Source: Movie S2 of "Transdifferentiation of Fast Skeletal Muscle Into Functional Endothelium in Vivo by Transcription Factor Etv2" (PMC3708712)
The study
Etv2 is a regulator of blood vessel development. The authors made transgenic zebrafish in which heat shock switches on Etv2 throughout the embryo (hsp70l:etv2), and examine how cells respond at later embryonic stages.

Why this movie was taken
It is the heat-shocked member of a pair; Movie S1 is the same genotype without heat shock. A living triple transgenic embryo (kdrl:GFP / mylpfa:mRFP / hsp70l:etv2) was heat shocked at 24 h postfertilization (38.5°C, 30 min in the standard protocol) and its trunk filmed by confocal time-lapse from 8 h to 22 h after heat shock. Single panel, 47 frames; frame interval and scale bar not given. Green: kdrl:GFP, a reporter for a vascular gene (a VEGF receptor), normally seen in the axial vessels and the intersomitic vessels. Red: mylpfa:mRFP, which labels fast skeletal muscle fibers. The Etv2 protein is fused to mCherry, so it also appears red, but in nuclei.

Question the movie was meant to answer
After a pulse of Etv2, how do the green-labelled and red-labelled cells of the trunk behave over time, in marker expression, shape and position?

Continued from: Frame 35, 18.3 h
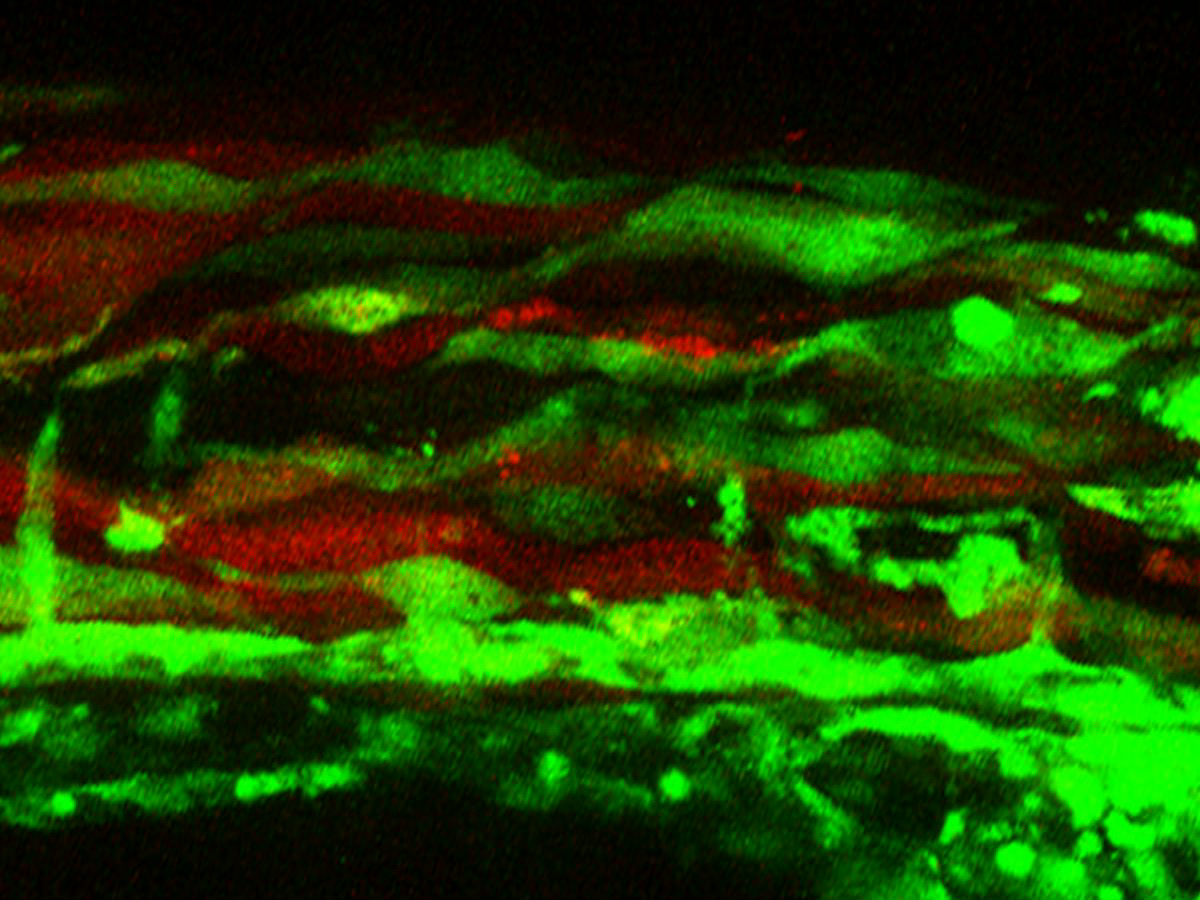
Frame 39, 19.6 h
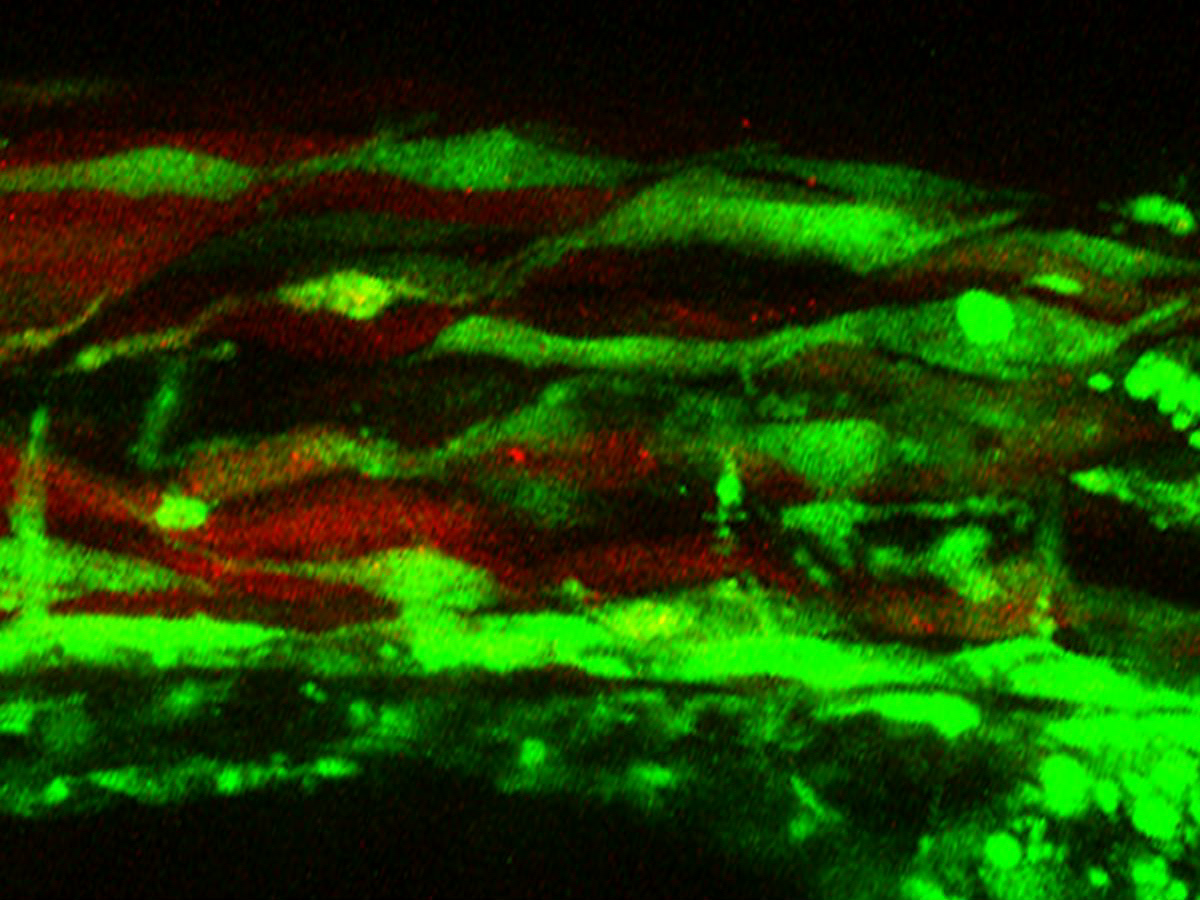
Clearance now reaches muscle cells that showed little vascular reporter. The condensed, granular mRFP-rich fibre fades from 18.7 h and is gone by about 19.3 h, supporting collapse as a step toward death. The two crumpled ventral fibres dim sharply by 18.7 h. A brief focus shift probably contributes, since vessel stalks come into view then too, including a stump of the shedding vessel, but when the view returns the cells remain dim and broken up, so they have probably lost GFP. The lumen-like gap was therefore a space between dying cells.

Endothelium is still being lost. The stalk beyond those fibres is smooth at 19.0 h and beaded at its base by 19.3 h, and the ventral vascular mass separates further into rounded bodies. The double-labelled body keeps moving away from the first vessel at a steady pace while changing outline, as expected of a motile cell or of material inside a phagocyte; free debris is less likely.

Surviving dorsal fibres keep their position as kdrl:GFP rises in several, so reporter activation alone does not dictate immediate collapse. The compact double-labelled dorsal cell also survives, with thin processes running from both ends, and ventral cells near the bases of the first two vessels regain or gain strong kdrl:GFP by 19.3 h.

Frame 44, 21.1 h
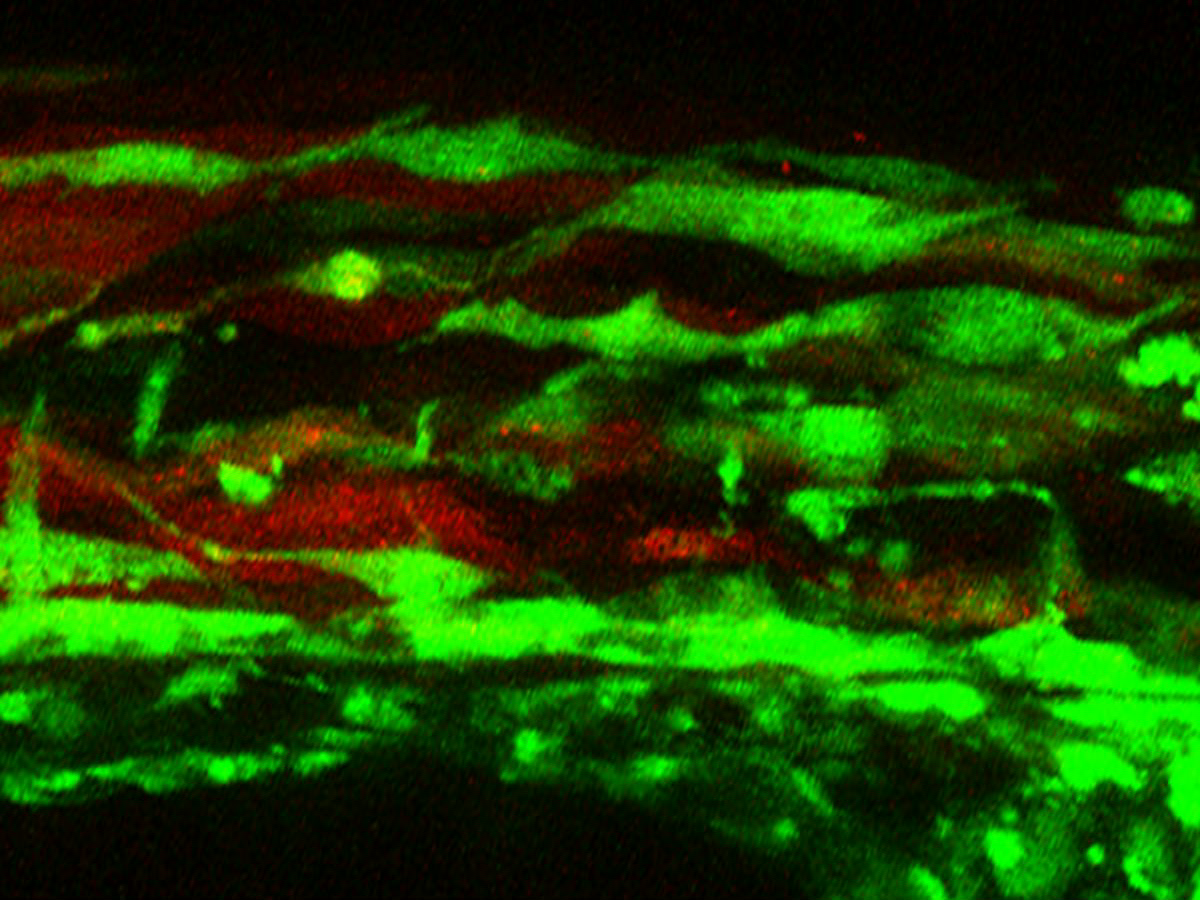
Cell loss and a different kind of shape change now run side by side. The first collapsed cell, a ball for hours, loses its sharp edge from about 19.9 h and is gone by 20.5 h. Its GFP appears to spread into the oval kdrl:GFP-positive cell around it, so it has probably lysed or been engulfed, though flattening is possible. The last large lumps of the crumpled ventral fibres go too, leaving small rounded bodies. An mRFP-rich ventral fibre with little kdrl:GFP turns compact and granular by 20.5 h.

Other cells change shape without disappearing. Above the axial vessel, cells at the bases of the first two intersomitic vessels brighten strongly; the second becomes polygonal and sends a thin arm toward the first, with a fine oblique process leaving the arm. Mixed signal there earlier makes a muscle origin likely, and the form is endothelial-like, but no lumen is visible. The double-labelled dorsal cell rounds further while keeping both thin processes. In the companion single-fibre movie, a converting fast fibre also bulges and extends thin processes, so this need not mean death.

A thin kdrl:GFP strand bridges a remnant body and the beaded stalk; a remnant edge is as plausible as a new process. The moving body travels on and becomes irregular.

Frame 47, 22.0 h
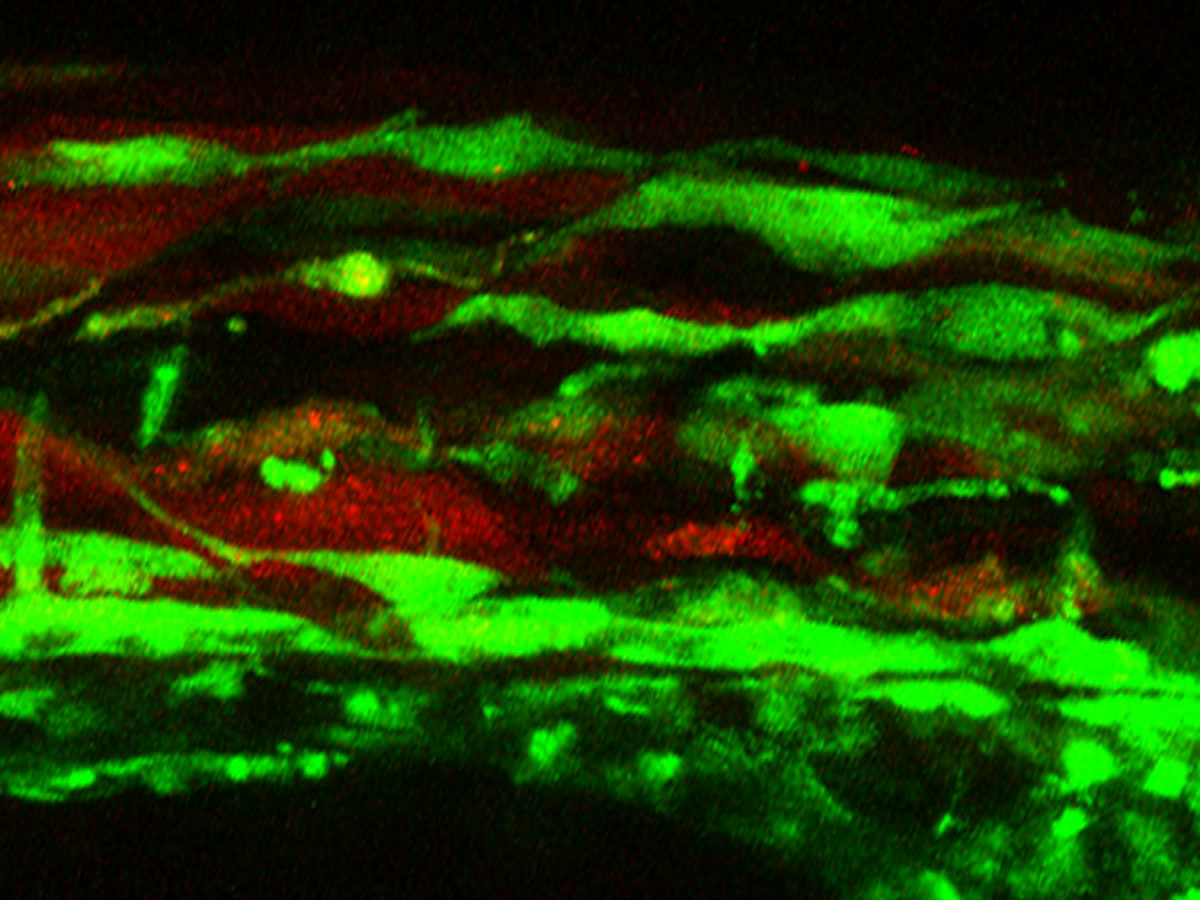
Muscle cells end the movie in mixed states: many have switched on kdrl:GFP, some have died, and a few have taken on endothelial-like shapes without a visible lumen or flow. The strongest case lies above the axial vessel, where the polygonal kdrl:GFP cell at the base of the second intersomitic vessel broadens, and its arm reaches toward the brightening cell at the base of the first. They merge in the image with axial and stalk signal, so they may be joining existing endothelium, but contact is not resolved and one may be a vessel remnant.

Loss continues. A reporter-positive body at the dorsal edge rounds and dims by 21.7 h and is gone at 22.0 h, while an irregular cluster below it becomes a smooth ball. The double-labelled ball keeps its thin ends, and the peaked swelling on one long fibre flattens, so not every shape change leads to collapse. The strand noted at 21.1 h loses its clear link to the beaded stalk, favouring a breaking remnant. The moving body becomes two-lobed, about two-thirds of the way to the second vessel.

In the unshocked embryo of the same genotype, muscle gains no kdrl:GFP and intersomitic vessels persist. Etv2 therefore probably reopened part of the vascular programme in committed muscle, although heat-shocked siblings lacking hsp70l:etv2 are still needed to separate Etv2 from heat.

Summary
Etv2 normally switches on vascular genes in endothelial precursors; here a heat-shock pulse also supplied it to muscle. At 8.0 h, kdrl:GFP marked vessels but not the faintly mRFP-positive fast fibres, and probable Etv2-mCherry lay in dorsal nuclei. Those nuclear signals had almost gone by 11.0 h. kdrl:GFP appeared faintly in the muscle region by 9.8 h, became clear in spindle-shaped fibres by 11.7 h, and spread unevenly until about 18-19 h, then kept brightening in responding cells. Its rise after the visible pulse suggests a sustained vascular programme, although GFP maturation and stability contribute.

Some fibres then collapsed, the first at 14.1–14.4 h. The cord-like fibre fragmented and vanished between 17.4 and 18.3 h, and the first collapsed cell, by then a ball, lost its edge and disappeared between 19.9 and 20.5 h, which fits death and clearance. Other reporter-positive cells survived, several with thin processes by 19.3–22.0 h. Intersomitic vessels stalled from the start and several fragmented from about 12 h, while the axial vessel persisted but thinned between the first two of them. In the unshocked Movie S1, muscle gained no kdrl:GFP and complete intersomitic vessels lasted throughout.

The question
The movie answers much of this. Muscle cells gain kdrl:GFP where they lie (8.0, 11.7 and 16.8 h), and co-expression with mylpfa:mRFP supports a muscle origin. Work in zebrafish reports that few cell types still respond to added etv2 after 24 h (PMC4318149). Loss of muscle identity is not shown: on average, mRFP stays roughly level in regions that become strongly kdrl:GFP-positive, and the oval dorsal cell was already mRFP-poor. In Movie S1 muscle mRFP roughly doubles, so conversion may block further maturation, but depth and settings differ. Many fibres stay elongated; others condense and disappear; some become polygonal or extend thin arms near the axial vessel (20.5–22.0 h). Movie S3 shows one fast fibre becoming kdrl:GFP-positive, bulging and extending processes, and the caption of Movie S4 reports blood flow through muscle-derived endothelial cells in a chimera. Here no lumen or flow is visible. Heat-shocked siblings lacking hsp70l:etv2 are still needed.

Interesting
1. Intersomitic vessels fragment while most of the axial vessel persists. Sprouting endothelium may tolerate excess Etv2 poorly, or may lose support from altered muscle. Vessels survive in the unshocked movie, so the loss is probably not a normal event at this age; heat alone is not excluded. Express Etv2 only in endothelium or only in muscle, and image a caspase reporter and blood flow.

2. Collapse does not track vascular reporter level: an mRFP-rich fibre with little kdrl:GFP condensed and was gone by about 19.3 h, while bright fibres survived and some grew or kept thin processes. Etv2 dose, failed attachment or light damage could decide this. I am fairly confident of the mismatch. Quantify early nuclear Etv2-mCherry per fibre, follow each cell's fate, label myosepta, and vary the laser dose.

3. A kdrl:GFP-bright body approaches the first vessel by 15.0 h, emerges on its other side and is free by 17.1 h, then travels about two-thirds of the way to the second vessel by 22.0 h. Its steady movement across a vessel suggests a motile cell or a macrophage carrying labelled debris, not a fragment shed there. The path is clear, the identity unknown. Repeat with a macrophage reporter and photoconvert single muscle or endothelial cells beforehand.

